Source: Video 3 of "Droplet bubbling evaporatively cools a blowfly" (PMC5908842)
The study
The authors film adult oriental latrine blowflies, Chrysomya megacephala, 7 to 15 days after metamorphosis, with infrared and X-ray imaging. They ask what function is served by bubbling, a behaviour in which a fly handles a droplet of crop fluid with its mouthparts.

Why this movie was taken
To see inside the head during bubbling and follow the path of the fluid. The fly (presumably alive, as it is behaving; no treatment stated) was fixed with bee's wax to a wood support in a microtomography scanner at about 20 °C. Single greyscale X-ray panel, no stain or marker reported; darker areas let less X-ray through. The head points left, with the front of the thorax at right. Labels at the start identify the droplet ("Drop of saliva"), compound eye, antennae, buccal apparatus, flight muscles and brain. Frame interval, playback speed and scale are not known. Many frames are repeats, and the last is dimmed, probably an editing fade.

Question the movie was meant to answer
Where does the fluid go during bubbling, and what changes in the droplet, mouthparts and inside the head?

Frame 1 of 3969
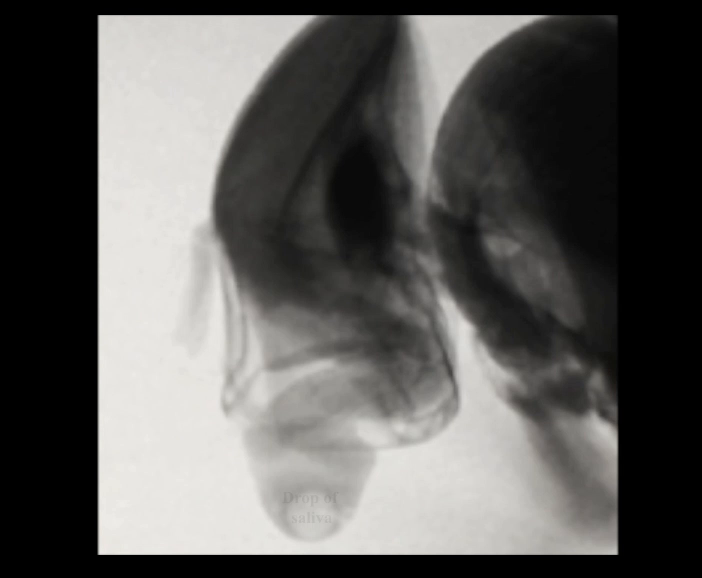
The fly is holding a large droplet outside its mouth, so at this moment at least part of the regurgitated fluid is external and exposed to air. In blowflies generally, swallowed liquid can be stored in the crop, a muscular sac off the foregut, and crop contractions can send it forward again to the mouth. The proboscis, with its spongy labellum at the tip, handles fluid outside, while the cibarial pump in the head draws it back in by muscles that widen its chamber. The caption calls the drop saliva, but it is probably mainly crop fluid mixed with some saliva.

X-ray absorption separates dense tissue and fluid from air. The compound eye and head tissue, and the flight muscles of the thorax, absorb strongly, whereas pale spaces around the buccal apparatus are probably air sacs or gaps between mouthparts. The drop hangs broadly from the mouthparts, which appear drawn up toward the lower head; a paler round region near its tip may be an enclosed air bubble.

One frame cannot show whether fluid is emerging, resting or returning. The movie will test where it goes; evaporative cooling, concentration of the meal and mixing with enzymes are all proposed functions that this view alone cannot distinguish.

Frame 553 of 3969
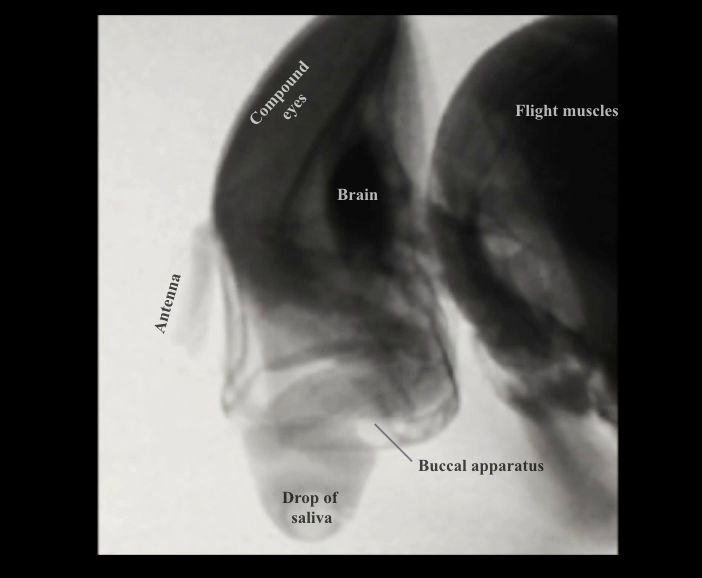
The fly shows no visible change: the drop keeps its size and outline, and the mouthparts, antenna and head stay in place while the labels appear. This is probably one image held for annotation, so it cannot show that the fly is resting with the drop out or how long it holds it.

The labels do clarify the route to watch. The dense oval behind the compound eye is marked as the brain, and it sits well above the buccal apparatus, between the mouthparts and the thorax. In flies generally, the foregut runs from the cibarial pump through the brain's central opening and neck, with the crop farther back. Fluid drawn in from the drop could therefore pass close to the nervous tissue, which would matter if evaporation had cooled it. No flow or temperature change is visible here, and a projection stacks all tissue along the beam, so this path is inferred.

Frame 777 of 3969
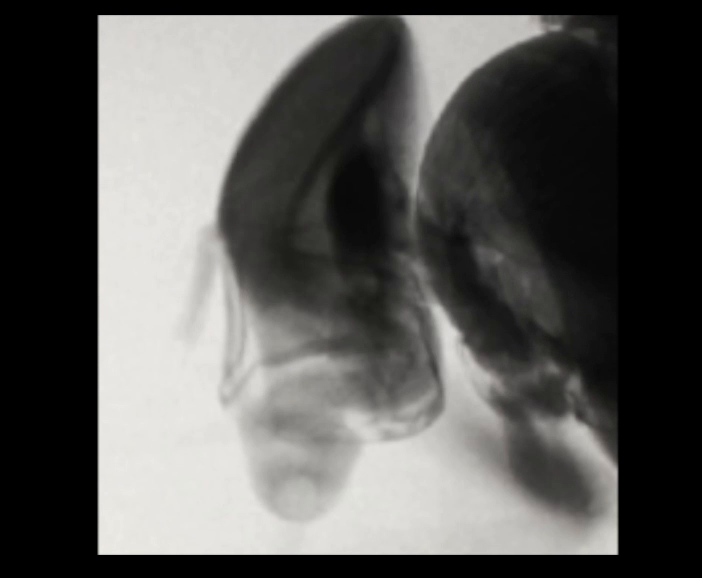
The living fly keeps its drop outside while it moves its legs and head, so fluid handling does not require the rest of the body to be still. Dense leg segments, probably of a foreleg, swing forward beneath the head, and a slender segment crosses the drop's shadow before mostly withdrawing. The drop's outline does not buckle, so the leg probably passes beside it along the beam. This could be grooming, searching for a foothold or struggling against the wax, rather than part of bubbling.

The drop looks slightly smaller, but the head turns or shifts within the beam, so clear fluid return is not shown. The mouthparts still hold the drop, probably by surface tension and wetting, and the pale sphere stays near its tip, which strengthens the case for a trapped air bubble.

Inside the head, the tissue just below the brain grows steadily denser while the legs are held still, whereas the eye scarcely changes. The foregut may be filling there; the authors' legend to this movie attributes a darkening in this part of the head to expansion of the oesophagus or foregut. The head also rises slowly and a leg reaches its rear edge, so a change of view could contribute.

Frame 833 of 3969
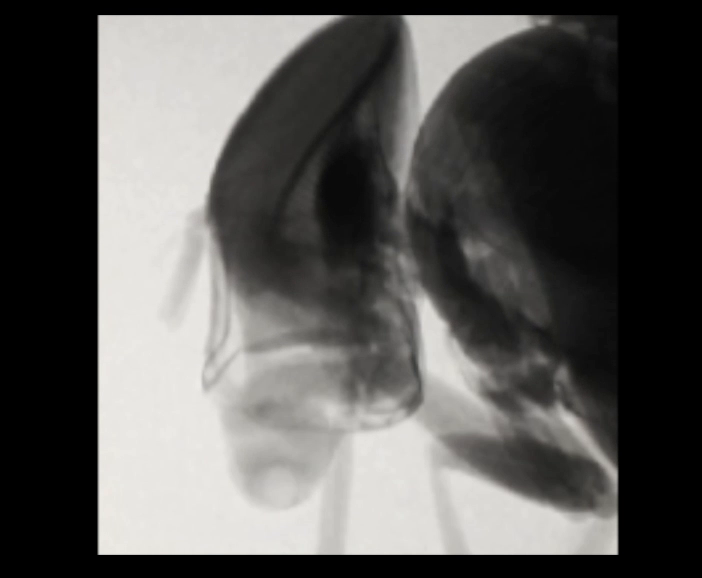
The fly keeps its drop out while both forelegs, or two segments of bent legs, swing forward beneath the head. The legs first hang back, then sweep forward quickly late in the interval and end sharper, so they have probably slowed. The thick, dense segment is probably a muscle-filled femur, and the thin, pale ones hanging below it, one beside the drop, are probably tibiae. Head and thorax shift forward together slightly, as expected if the fly braces or struggles against the wax; leg searching would look similar.

The drop keeps its length below the mouthparts and its pale sphere near the tip, so no net emptying or filling shows. Wetting and surface tension are evidently enough to hold it through this movement. The back of the lower head looks denser, but a leg segment now reaches its edge, so overlap explains this at least as well as fluid entering. Bubbling itself appears to be in a holding phase here.

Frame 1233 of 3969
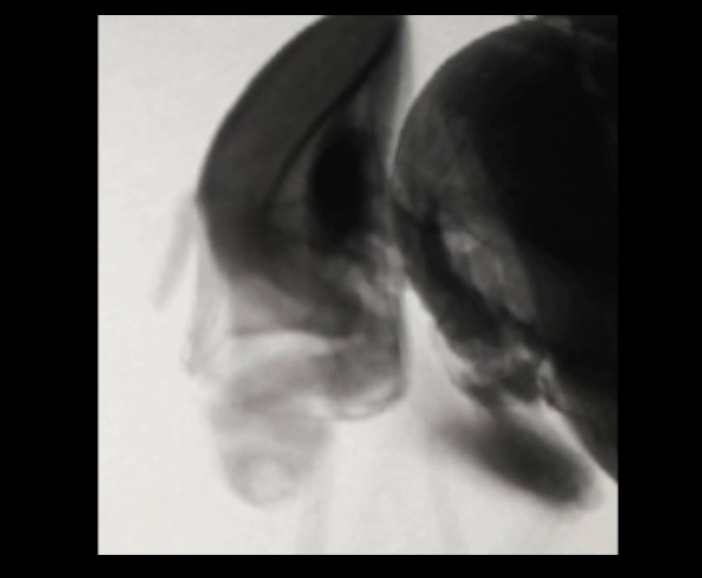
The fly slowly loses liquid from its drop in this interval, and a dense body comes and goes inside its head. The legs and head stay almost still while a rounded dark mass fills just below the brain over the first third, holds, then breaks up and clears within about a tenth of the interval, leaving pale pockets in its place. The eye's density is steady throughout, so neither leg overlap nor a large head turn explains it. This probably shows the foregut filling with liquid and emptying, as the authors' legend describes for this part of the head. Blood moving in and squeezing the air sacs would look similar, and the pale patch behind the neck, probably an air sac, is dim while the mass is dark and brightens as it clears.

The drop keeps its general shape and pale sphere, but absorbs roughly a fifth less than before. Swallowing is likely, since the decline accompanies the filling, but evaporation would also shrink it, and the direction of flow is not seen.

At the end, head, mouthparts and legs blur together. The gap between lower face and mouthparts widens and a grey body, probably part of the proboscis, slopes toward the drop, so the fly is tipping its head or extending its proboscis during a leg movement.

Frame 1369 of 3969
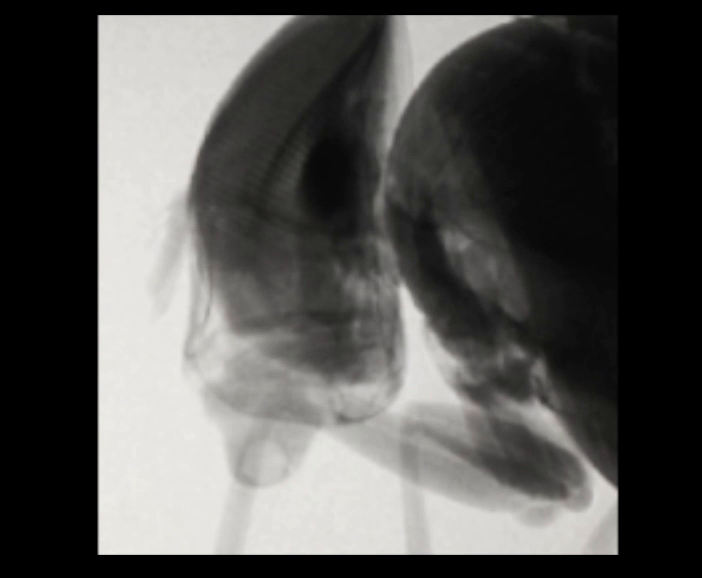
The fly turns its head abruptly, and this changes how the drop is seen more than it proves any drinking. The drop first keeps its size while the legs hang back. Head and mouthparts then smear in one quick movement, while the thorax stays sharp, and settle into a new pose that is held to the end. In that pose the brain's shadow is shorter and rounder, extra edges cross the lower eye and face, and the pale space in the lower face is filled by a dense band. A head rolled or twisted on the neck would lay the two eyes and cheeks over each other differently and produce all of this at once.

The drop looks shorter and much narrower from the same moment, and its pale sphere rides closer to the mouthparts. A turned head would show a flattened drop edge-on and hide its base, so cibarial suction is possible but is not established. The forelegs swing forward with the turn, so neck and leg muscles act together, as in struggling or searching for a foothold. No dense body fills below the brain as it did earlier, which also argues against a large swallow here.

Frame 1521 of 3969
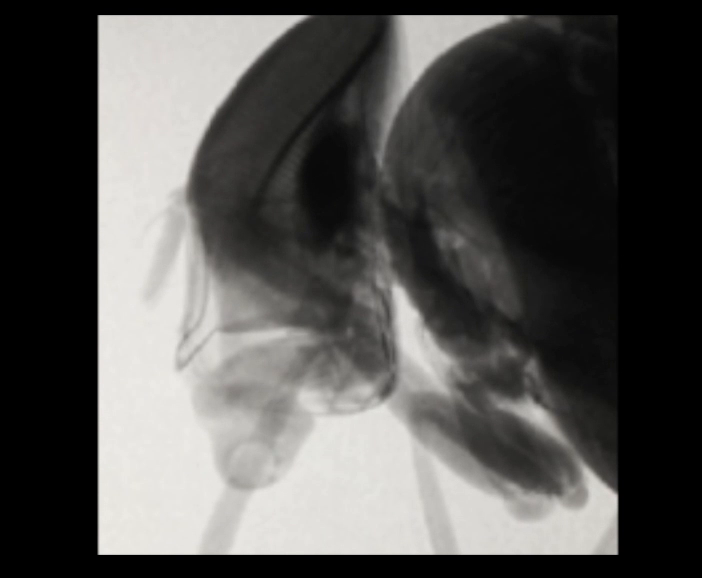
The fly turns its head back as this interval opens, and most of the drop's bulk comes back into view. The brain's shadow lengthens, the dense band across the lower face vanishes, and the pale facial space reopens in the same step. The drop again hangs broad and long from the mouthparts, absorbing only slightly less than before the turn. The apparent sudden loss was therefore mostly a change of view, and the facial darkening was overlapping head parts rather than incoming fluid. A small intake during the turn remains possible, because the drop is a little narrower.

The forelegs swing back with the head turn, then forward again to rest beneath the thorax, with a tibia crossing the drop's shadow. The pairing of head and leg movement fits one motor act such as struggling or searching for a foothold.

Afterward almost nothing moves. The pale sphere stays near the tip of the drop and the mouthparts make no visible stroke, so the fly is simply holding its liquid. No dense body forms below the brain during this hold.

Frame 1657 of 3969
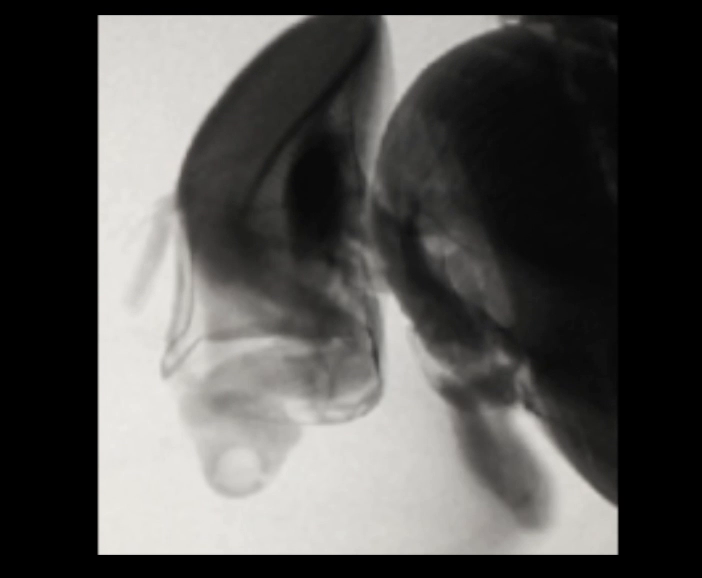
The fly keeps holding its drop with little visible change while the forelegs carry out two bouts of movement, so no stroke of intake or release accompanies them. The legs swing down and away from the head quickly enough to blur, return to nearly the same folded posture, hold there with another slender segment appearing, then swing down again at the end. Head and front of the thorax shift forward together slightly with that last swing, which fits bracing or struggling against the wax better than a feeding stroke.

With the leg shadow gone from beside the drop, the sphere is clearly paler than the liquid around it, strengthening the case for trapped air. The lower back of the head also turns paler and smoother each time the legs leave and mottled when they return. Leg overlap, or a slight head turn, probably explains much of this. The region just below the brain is only mildly denser during the first bout, with no rounded dark mass, so no clear filling of the foregut is seen.

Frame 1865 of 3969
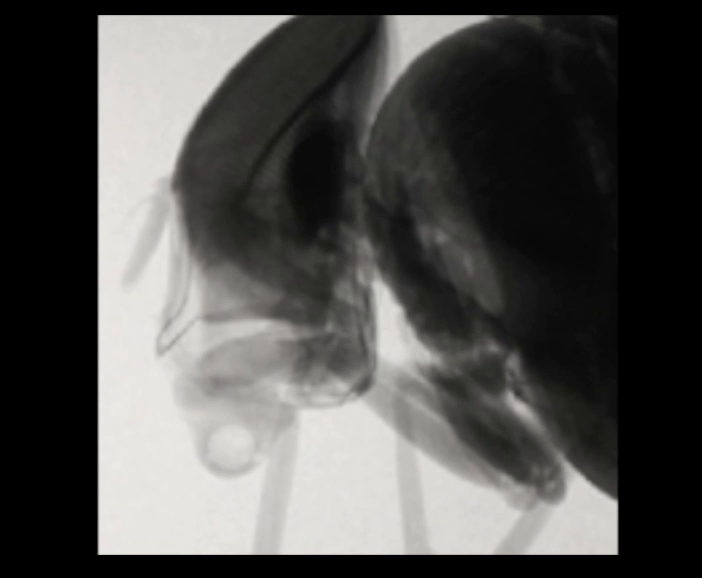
The fly holds its drop still, yet the liquid around the bubble thins slowly. The forelegs finish their swing and fold beneath the thorax by the first third of the interval, then keep that posture. The side of the drop facing away from the legs absorbs about 15% less by the end, and the rim around the bubble narrows, so liquid is leaving without any visible stroke of the mouthparts. Gradual swallowing and evaporation would both do this, and a small change in view could add to it.

Head, thorax and drop rise together slightly, as if the fly pushes up on its legs, though a shift of the mount would look the same.

The lower back of the head is still smooth just after the legs return. Later, while they hold still, the tissue below the brain turns darker and mottled and the pale patch behind the neck dims. Leg overlap cannot cause this. Blood moving forward against the air sacs, or liquid entering the foregut, would darken both places together, and the movie does not separate them.

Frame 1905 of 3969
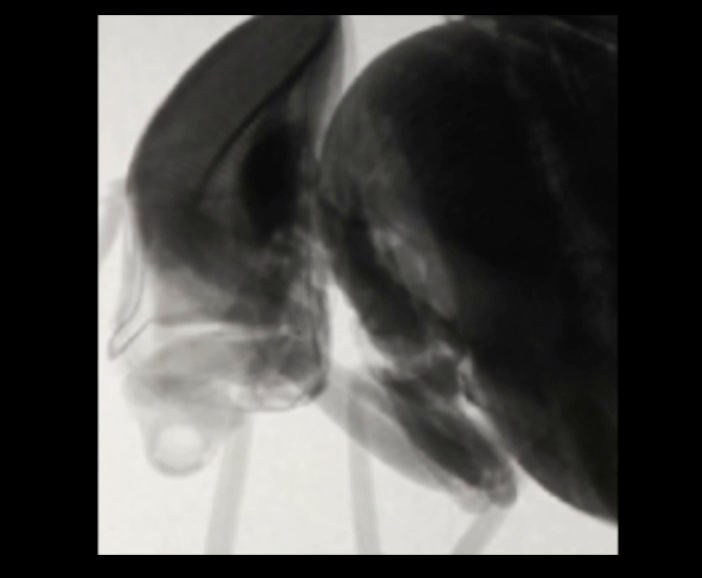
The fly keeps holding its drop and makes no visible mouthpart stroke. The drop keeps its length, its thin liquid rim and the probable air bubble. Head, thorax, mouthparts and folded legs all move forward together, in small steps and by nearly the same distance, with the leg segments close to their earlier angles. A fly pushing off planted feet should change its leg angles, so the wood support or scanner stage probably moved instead; a slight slide of the whole animal is less likely. My earlier reading of whole-body shifts as bracing against the wax therefore carries less weight.

Inside the head, the brain's shadow keeps its shape. The tissue below and behind it stays dark and patchy, and the pale patch behind the neck stays dim, so the state reached before the shift continues rather than being produced by it. Liquid in the foregut or blood pressing on the air sacs could maintain it.

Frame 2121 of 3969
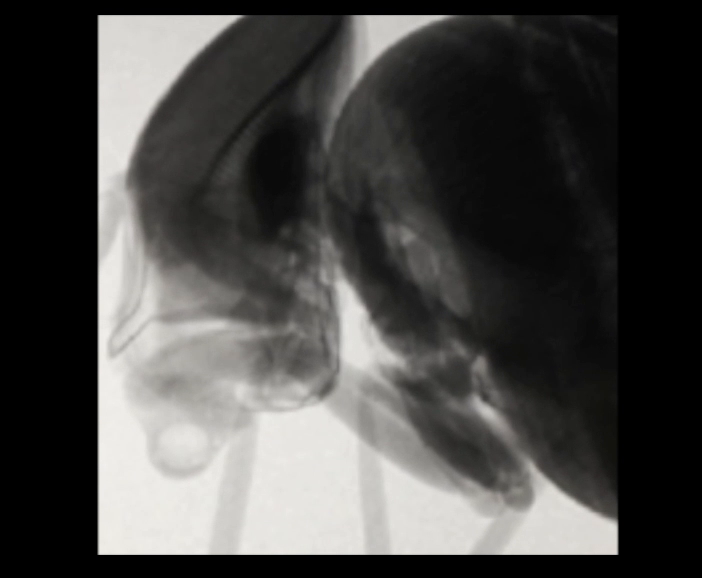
The fly holds its drop without a visible stroke while the density inside its body shifts. The drop keeps its length and probable air bubble and loses at most a little liquid. In the first half, the dark tissue below and behind the brain clears to pale pockets, and the pale patch at the front of the thorax, just behind the neck, brightens with it. The thoracic patch then dims, while most head pockets remain.

This is the same pairing as before, in reverse: head and thorax darkened together, and now clear together. Air sacs in both regions are probably expanding as blood shifts away, or as liquid leaves the foregut and stops pressing on them, and then partly yielding.

A change in viewing angle could also contribute. The body sinks slightly and rises again, and by the end the back of the head and thorax lie farther back while the face has scarcely moved. That suggests a small rotation, so the simple stage shift I favoured last time is not enough. No fluid column is resolved connecting mouth to thorax.

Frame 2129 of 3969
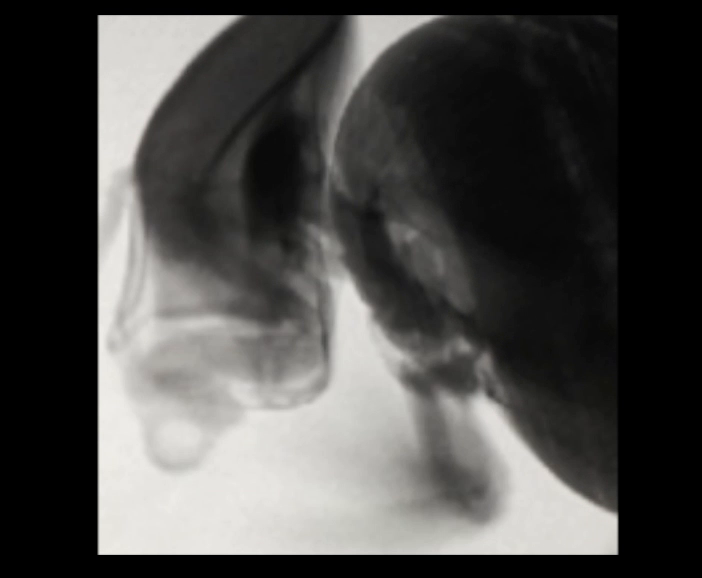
The fly starts a fast foreleg sweep while still holding its drop. The femora, folded back under the thorax, now swing down from their bases, and the tibiae smear forward beneath the head as they probably extend. A quick sweep like this fits searching for a foothold, struggling or the start of grooming. The femora change angle while the thorax barely moves, so leg muscles drive it, not a shift of the support.

The drop still hangs with its bubble at about the same length. Its rear edge, now clear of the tibia, slopes broadly up to the mouthparts, so no clear intake or release shows, although slight softening there may mean a small mouthpart movement.

The head narrows from both sides, so it probably turns on the neck. Pale pockets behind the mouthparts fade at once while the thoracic patch persists. A change this sudden comes from viewing angle and leg overlap, unlike the slow, paired clearing of head and thorax just before it.

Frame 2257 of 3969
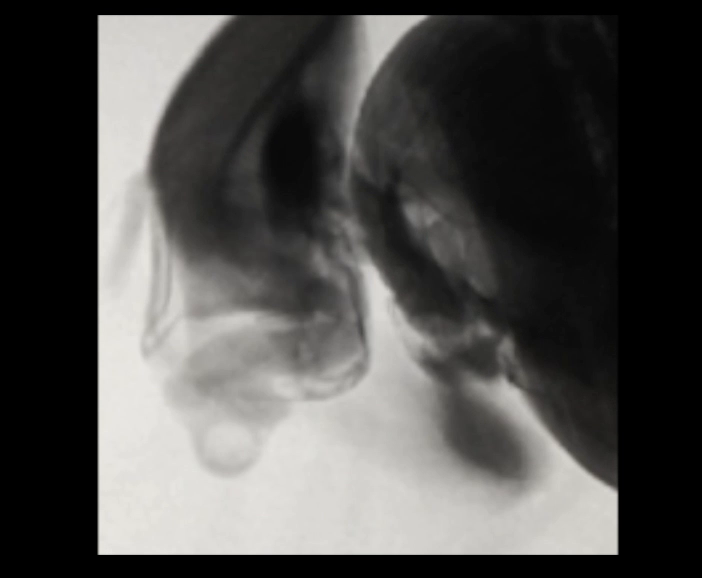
The fly turns its head on the neck and back again while its forelegs keep sweeping, with no clear stroke of intake or release. The head smears early while the thorax stays sharp, so neck muscles drive the turn. It then holds a pose in which the brain's shadow is shorter, the lower face is darker and the rear edge patchier, matching the turned pose it held earlier. The forelegs fold beneath the thorax during that pose, then swing again as the head returns.

In the turned pose the drop looks like little more than the bubble and a thin rim, yet its broad liquid base reappears afterward. The proboscis and liquid were probably seen from another angle or partly hidden, although brief retraction and re-extension could look similar. The bubble keeps its size throughout.

This repeats the earlier turn almost exactly: head, face and drop changed together and came back together. It confirms that darkening of the lower face and sudden narrowing of the drop in this pose do not show drinking. The thoracic pale patch persists through the turn, so it does not depend on head posture.

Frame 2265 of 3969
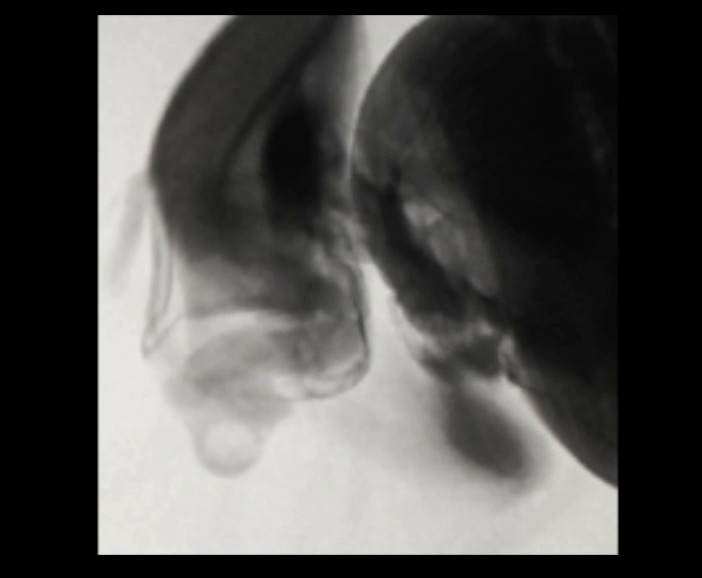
The fly shows no visible change here. The foreleg keeps the same smear under the thorax, and a leg caught in mid-swing could not hold that blur while truly at rest, so this is almost certainly one X-ray exposure repeated. The interval therefore says nothing about how long the leg movement or the holding pause lasts.

The repeated view does confirm the state after the head turn. The remnant still hangs from the mouthparts with a broad liquid base and the probable air bubble near its tip, the lower face is pale again, and the thoracic patch, probably an air sac, remains open behind the neck. No liquid is seen entering the head or passing the brain, so the route of the fluid that left the drop earlier stays unresolved.

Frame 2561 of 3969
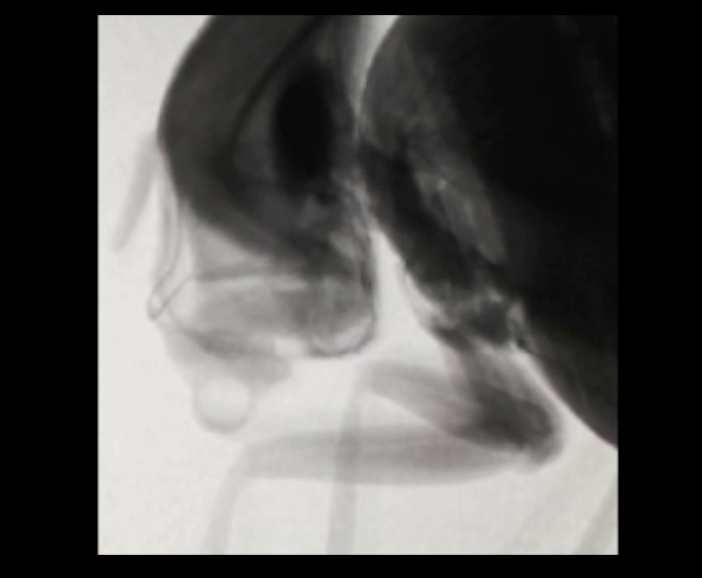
The fly loses more of the liquid around its bubble while its forelegs alternate between postures. Early on the head blurs once more, and the legs sweep. The femora then settle forward beneath the head and hold, with the tibiae crossing the drop's shadow, before the legs sweep again and settle lower, clear of it. With the drop in clear view, the bubble keeps its size but the rim and the neck of liquid above it are thinner than before, and the drop absorbs about a quarter less. No sudden stroke accounts for this, so liquid is probably being swallowed gradually or evaporating; the legs probably pass beside the drop.

A slower change is internal. The pale patch behind the neck, probably an air sac, dims gradually and does not follow the leg sweeps. A rounded pale pocket below the brain, clear early on, also fades. Blood shifting forward, or liquid entering the foregut, could compress both. Head and thorax also rise, the head slightly more, and the lower face clears, so slight rotation remains an alternative. No fluid column is resolved passing the brain.

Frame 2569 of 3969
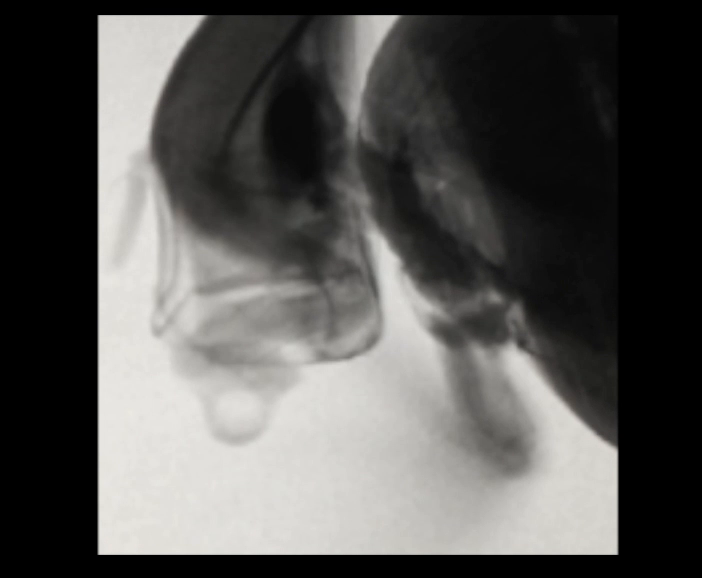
The fly nods and probably turns its head on the neck during another fast foreleg sweep, without a clear bubbling stroke. Its femora and tibiae, sharp a moment ago, smear to a haze, while the coxae blur mainly toward their tips, as expected if they swing from the thorax. The thorax itself stays put, so neck and leg muscles are acting rather than the support moving. The eye shifts forward while the mouthparts and drop move down and back, tucking the face toward the thorax.

The remnant keeps its bubble and liquid rim; its more even, funnel-like base is probably a new view of the same liquid, though slight proboscis movement is possible.

The lower back of the head loses its mottling as a second curved edge appears, probably the two cheeks no longer overlapping. Because no leg covered this area before, head angle now best explains such abrupt clearing, while the thoracic patch is unchanged. No fluid passage past the brain is resolved.

